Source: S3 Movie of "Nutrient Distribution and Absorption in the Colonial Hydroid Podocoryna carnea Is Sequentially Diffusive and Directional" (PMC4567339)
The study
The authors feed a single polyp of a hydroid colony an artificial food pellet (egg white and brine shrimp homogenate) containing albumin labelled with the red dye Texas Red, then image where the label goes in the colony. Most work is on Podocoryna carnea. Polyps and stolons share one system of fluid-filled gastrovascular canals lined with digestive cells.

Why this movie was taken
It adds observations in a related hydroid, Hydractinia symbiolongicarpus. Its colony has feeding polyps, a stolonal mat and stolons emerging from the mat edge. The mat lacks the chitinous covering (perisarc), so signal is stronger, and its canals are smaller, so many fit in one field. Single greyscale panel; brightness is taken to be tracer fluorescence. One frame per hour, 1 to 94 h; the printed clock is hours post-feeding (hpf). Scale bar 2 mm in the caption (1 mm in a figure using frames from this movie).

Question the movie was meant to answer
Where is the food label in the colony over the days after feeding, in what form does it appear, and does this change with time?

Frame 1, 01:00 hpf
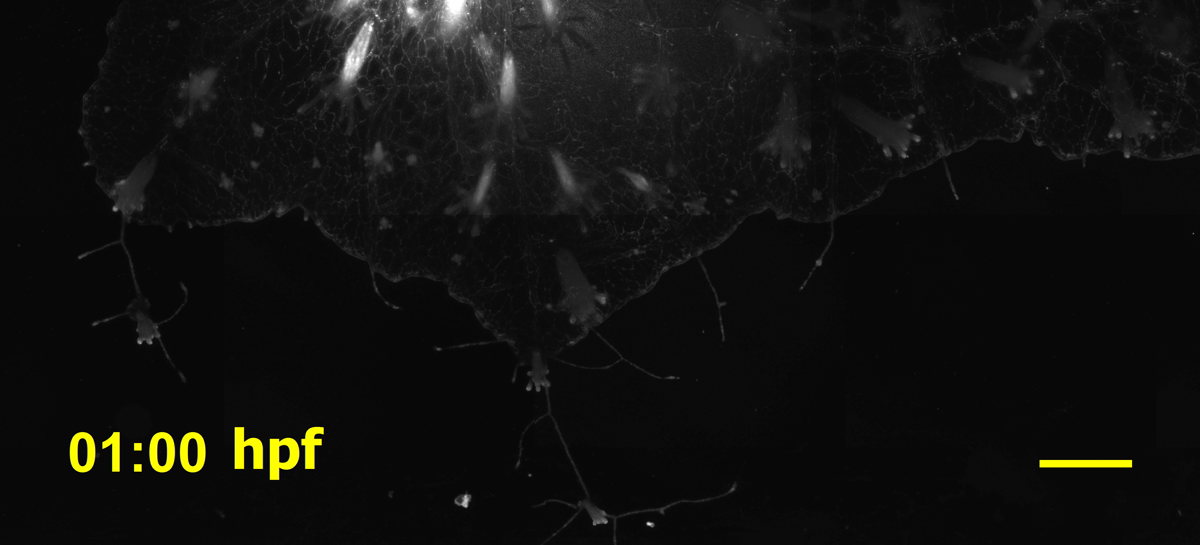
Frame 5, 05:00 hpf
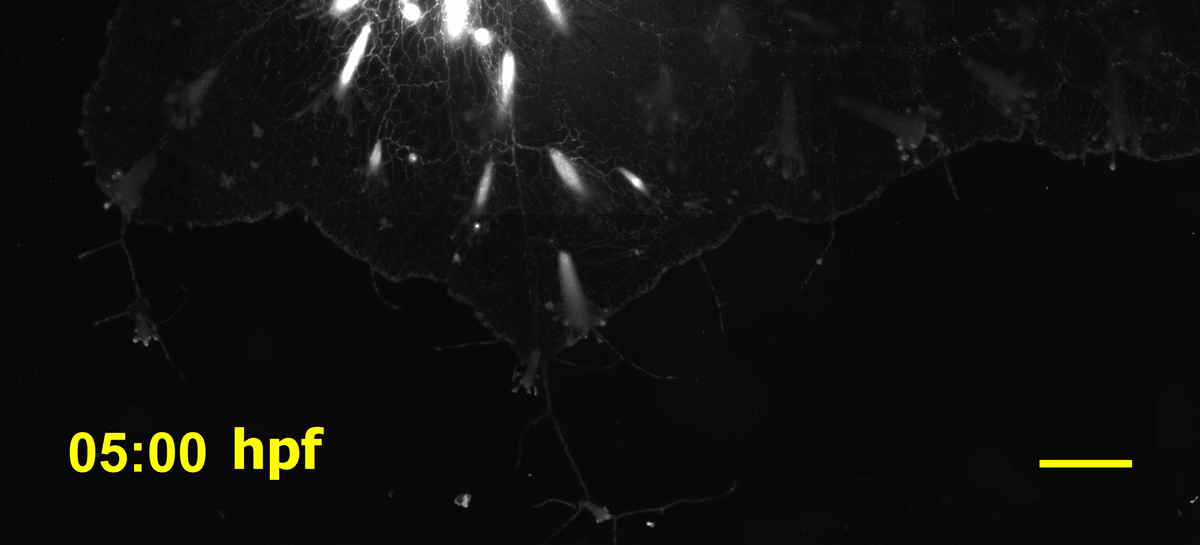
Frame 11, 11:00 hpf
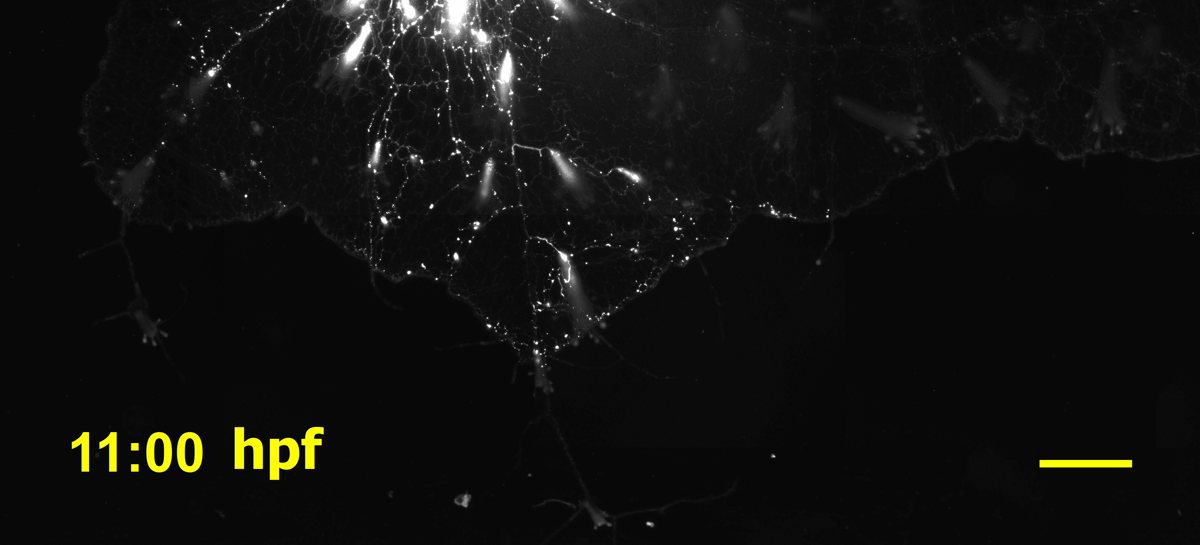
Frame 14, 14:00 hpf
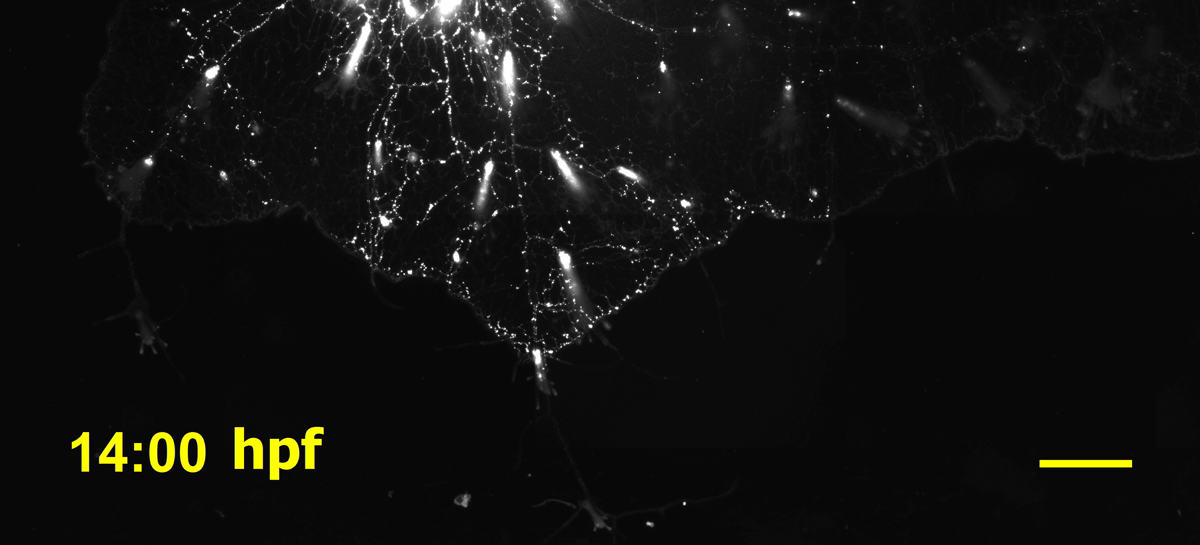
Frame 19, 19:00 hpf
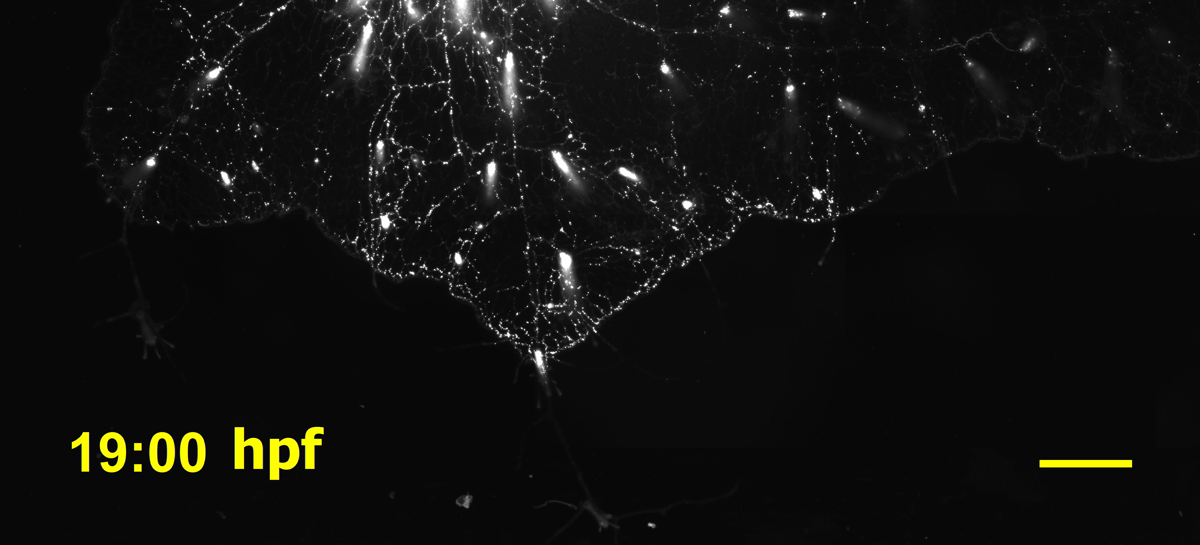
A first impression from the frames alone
After hours of diffuse filling, label switches within about 3-5 h to discrete beads over a wide area. Frames: diffuse polyp and canal glow changes little at about 6-8 h. Beads then stud canals and reach the margin by 11 h, while several polyp columns dim. Inference: the delay suggests a timed step rather than simple spread. Fed or neighbouring polyps may release packaged material (shed digestive cells, vesicles or residual bodies) after a first round of intracellular digestion. Alternatives are late breakdown of the pellet into fragments, or lining cells concentrating existing dilute label until beads become visible.

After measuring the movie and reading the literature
Food label reappears as particles hours after feeding
In one filmed hydroid colony, food label that first spread as a smooth glow reappears from about 8-9 hours after feeding as bright beads in the canals, a late second round of food distribution that the source paper already reports.

What cannot be tested comes first. This is one Hydractinia colony, filmed hourly, with the food source saturated and cut by the frame edge. It does not show what releases the beads or what they are.

What is seen: the label first fills polyps and canals near the source as a smooth glow. Strong bright points number 49-67 from 5 to 8 h, then 81, 195, 339, 504 and 579 at 9, 10, 11, 12 and 14 h, and about 940 by 28-41 h. The first beads are visible in a left canal at 8-9 h and the lobe margin is studded by 11 h. Onset falls at 9-12 h in 18 of 27 sectors and at 14-20 h in the other nine. Drift, background and frame checks found no artefact.

Two parts of the observation need narrowing. The glow was not quite steady: bead-free canal contrast falls from 3 to 9 h in all five regions measured. Polyps do not broadly dim at onset; unsaturated lobe polyps fade beforehand, then brighten, and three of three profiled bases flare at 10-11 h.

Where does the label come from? With polyps masked, four of five regions gain 43-87% above background by 14 h; the near-source region does not gain. That favours delivery over gathering of local label, but canal contrast keeps falling in two of five regions, so some local concentration is possible. Most beads persist for an hour, which suggests lodging or uptake. Distance alone does not set onset; canal routing could.

In Podocoryna, S2 Movie shows particles at 10 and 12 h, and Fig 6 places them in the lumen. My displacement test on S2 did not separate particles from lining, so that support is visual.

The best account, at about 75%, is re-export of absorbed label as particulates. A hidden pellet remnant remains possible: the early complete dissolution is reported for Podocoryna.

The finding is not new. For this very movie the authors describe a sharp transition to release of large numbers of particulates, illustrate it in Fig 7 and discuss ejection, apocrine secretion and discoidal vesicles. Fig 8 and S3 Fig show late uptake in Podocoryna. Green Hydra digestive cells shed fragments during feeding, seen at 15 minutes. Only the bead count and onset map are extra. Local release by unfed polyps is conceivable but weakly supported.

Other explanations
1. Late break-up of leftover pellet, about 12%. For: the saturated source could hide a remnant; undissolved food lodges in canals early in Podocoryna. Against: the paper reports early dissolution and no solid waste, but for Podocoryna; few beads at 1-7 h. Not excluded in Hydractinia.
2. Lining cells concentrating local label, about 6%. For: bead-free canal contrast falls 3-9 h in 5 of 5 regions, and goes on falling to 14 h in 2 of 5 (left 9.9 to 8.2, near source 9.6 to 7.8); the all-pixel near-source median also falls, 22 to 17 from 5 to 14 h. Against: net gain in 4 of 5 regions, and canal contrast flat from 9-10 to 14 h in 3 of 5.
3. Onset set by distance alone, under 5%. Lobe sectors at 320-400 px start at 11 h, others at that radius at 14-20 h, and two left sectors at 160-320 px at 9 h, before 4 of 5 nearest sectors at 10 h. Canal routing can explain this.
4. Drift, gain or splicing: rejected. Focus was not measured directly, but mat and canal outlines stay sharp through onset.

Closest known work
PMC4567339 (opened; source): same movie, switch and mechanism; only a bead count and onset map are left as additional.
PMC2432043 (opened): green Hydra digestive cells pinch off fragments and exocytose algae during feeding; same kind of release, but seen 15 min after feeding, solitary polyp, algae rather than food tracer.
PMC6733828 (passages opened): review of digestive systems; no delayed release in the passages returned.
PMC4659590, PMC4582120 (not opened; search openings only): Podocoryna flow and polyp-stolon junctions.

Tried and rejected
Drift, gain and duplicate frames; local concentration as main cause (weakened, not eliminated); distance alone; broad polyp dimming at onset. Earlier wording that regions 'double' was withdrawn: those boxes included polyps; with polyps masked the gain is 43-87% in 4 of 5 regions. In S2, spot displacement fails to separate particles from lining, and signal in the brightest 1% separates 12 h (0.45-0.84) from 1.2 h (about 0.15) but not 10 h (0.10-0.15); the 10 h case rests on particles seen in frames 140, 168 and 180 and the movie's label.

